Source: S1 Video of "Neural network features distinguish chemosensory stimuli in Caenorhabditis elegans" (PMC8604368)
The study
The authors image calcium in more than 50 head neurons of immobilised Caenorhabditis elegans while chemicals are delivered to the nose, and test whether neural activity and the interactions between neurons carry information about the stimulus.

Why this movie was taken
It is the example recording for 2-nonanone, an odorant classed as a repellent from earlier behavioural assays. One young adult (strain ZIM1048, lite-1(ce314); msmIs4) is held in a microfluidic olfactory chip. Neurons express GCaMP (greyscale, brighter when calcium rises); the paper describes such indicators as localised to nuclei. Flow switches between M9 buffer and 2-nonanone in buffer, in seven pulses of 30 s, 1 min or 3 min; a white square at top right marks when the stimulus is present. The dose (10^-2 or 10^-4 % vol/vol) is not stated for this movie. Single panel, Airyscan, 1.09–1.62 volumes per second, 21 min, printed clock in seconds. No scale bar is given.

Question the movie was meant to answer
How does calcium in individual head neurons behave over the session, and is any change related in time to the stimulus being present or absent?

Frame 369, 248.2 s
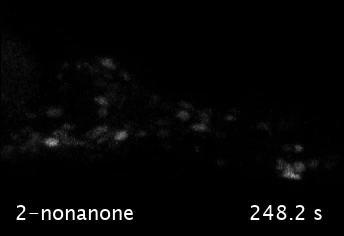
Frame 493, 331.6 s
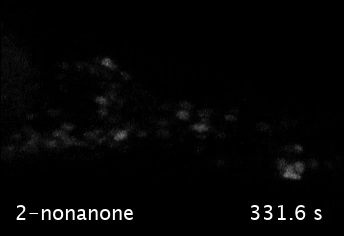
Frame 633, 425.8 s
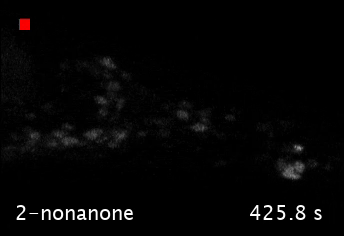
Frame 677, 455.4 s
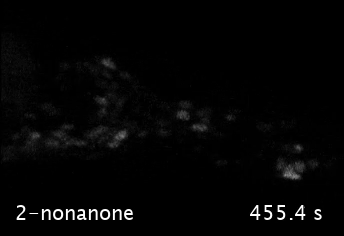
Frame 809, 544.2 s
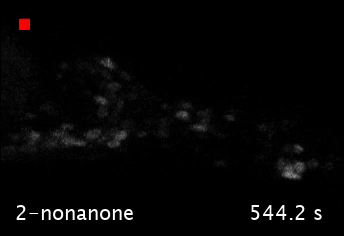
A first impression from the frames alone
Long odour exposure seems to make the slow off neuron respond sooner as well as more strongly. Seen: after both 3 min pulses this neuron starts rising within about 3-6 s of removal, peaks about 11-14 s after it (near 251 and 1096 s) at about four and three times its odour level, loses over half its gain in about 25 s and then decays slowly. After 30 s and 1 min pulses it roughly doubles, peaks later (near 585-590, 743 and 862 s) and begins later; it had not clearly risen 6 s after the first 30 s pulse. The 90 s gap after the third 30 s pulse rules out returning odour as the reason for the small rise. Known: AWB is suppressed by 2-nonanone and activated by its removal, and AWC off responses grow with exposure. Inference: a slow component follows every removal, and a fast component is added only after long exposure, for example through a threshold, accumulated second messenger or extra synaptic input. A larger response also crosses detection earlier, so latency must be measured on scaled traces.

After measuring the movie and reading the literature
Long odour exposure enlarges the post-odour calcium rise
In one worm, two cells that brighten when a repellent smell is removed did so two to four times more strongly after both 3 min exposures than after all five shorter ones, but a sooner start was not shown.

The claim has two halves, and only one holds. That these cells respond more strongly after long exposure is clear; that they respond sooner is not. The decisive tests, randomised exposure lengths, a buffer-switch control and labelled neurons, cannot be run on these files.

Two cells brighten when 2-nonanone is removed: a bright one in the long row (M) and a weaker one beyond it (W). The preparation is still, unclipped and without repeated frames. In both cells, both 3 min pulses give larger rises than all five shorter pulses: M reaches 3.65 and 2.93 times its odour level against 1.5-2.0, W 4.5 and 3.5 against 1.9-2.5. Large responses come first and last, so drift cannot order them this way. One comparison speaks against recovery time: the first 30 s pulse followed 210 s without a removal, the last pulse 242 s, yet the former gave about a third of the rise.

For timing, each response was scaled to its own peak. M reaches half in 5.3 and 2.9 s after long exposure, and 10.0, -1.1, 6.7, 6.3 and 7.8 s after short ones. The earliest of all follows a 30 s pulse. A fast off cell shows that marker and odour arrival differ by up to 4 s. Corrected for this, four of five short pulses remain later in M, but the rank test gives 5 of 21. W shows no difference.

Is a separate component added? In W the level 40-58 s after removal is the same after long (+4.0, +3.8) and short (+3.2 to +4.7) pulses, although the peak is three to four times larger. This suggests a fixed return from odour suppression plus an overshoot after 3 min. However, fits over the first 27 s do not separate this from a single response with variable gain in W (BIC 69.8 and 71.2), and in M the advantage is mostly fewer parameters. M's late level is variable.

In other worms, one isoamyl alcohol cell and one NaCl cell show the size effect; benzaldehyde and diacetyl cells do not. NaCl contradicts both shorter latency and a fixed late level.

The paper plots the size effect in S7 Fig Ai, without comment that I found. Growth of the off response with exposure is established for AWC, with an accumulation model (PMC3426523), and AWB off responses to 2-nonanone are known (PMC8830790, PMC5441874). What remains is a new case in one worm, with cell identity and cause untested.

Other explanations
1. Gain of one adapting response grows with exposure; apparent earliness comes from size and arrival jitter. For: flexible gain model fits W 0-27 s with lower RSS than the two-part model; W latency unchanged; M latency p=0.24. Against: equal late level in W despite 3-4 fold larger peak; zero-lag scaled copy fits poorly. 0.3.
2. Indicator non-linearity or slow nuclear GCaMP sharpening large responses. For: nuclear signal, large range. Against: does not produce the size difference from equal inputs. Not excluded, 0.1.
3. Pulse order, bleaching, drift. Against: large responses are first and last, five small lie between; no shift. 0.02. A decline from first to last long pulse (M 3.65 to 2.93) may be bleaching or adaptation.
4. Recovery since the previous off response. Against: pulse 2 had 210 s, pulse 7 had 242 s, yet M rose 17.8 vs 49.6 and W 4.5 vs 16.2; one comparison only. 0.04.
5. Delivery: odour absorbed by the chip or flow change. Against for size: the fast off cell at the same removals does not follow duration at pulse 7 (10.6 vs 7.1-14.0). For, on latency: its timing jitters up to 4 s. 0.04.

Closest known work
Nearest: PMC3426523 (opened by passages), a model of AWC built on recordings. Requirements taken from data: calcium rises within 1 s of removal, peaks within 10 s, and the peak increases with exposure from 1 to 5 min; explained by complexes accumulating in odour. Same: larger off response with longer exposure, similar peak time, accumulated-messenger idea. Differs: attractive odour, AWC; no fixed plateau or latency claim seen.
PMC8830790 (passages): AWB suppressed by 2-nonanone, activated by its removal; off size and latency both measured, changed by osm-5 mutation. Exposure length not varied in passages read.
PMC5441874 (passages): AWB gradually integrates falling 2-nonanone over ramps of 45, 90, 180 s. Not prior exposure.
PMC4935464 (passages): AWC-ON overshoot after butanone depends on dose; 90 min conditioning speeds recovery.
PMC8600271 (searched inside): no 2-nonanone passage.
Left as new: the same size rule for unidentified cells with a repellent, and the common late level in W.

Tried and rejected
First region for M, (51,150), lay below the cell and showed no off response; corrected from the difference image. Mean-grey detection of the stimulus square failed in the other movies, replaced by red minus green. Peak time as latency: short responses are flat-topped. 3 sd crossing: depends on size. Two-exponential decay as proof of two components: preferred in W (AIC 48.1 to 22.6; 12.2 to 9.5) but not decisively in M (131.8 to 129.0; 134.0 to 137.7). Explicit gain versus step-plus-burst fit: no preference in W, small residual difference in M; it lowered my confidence.

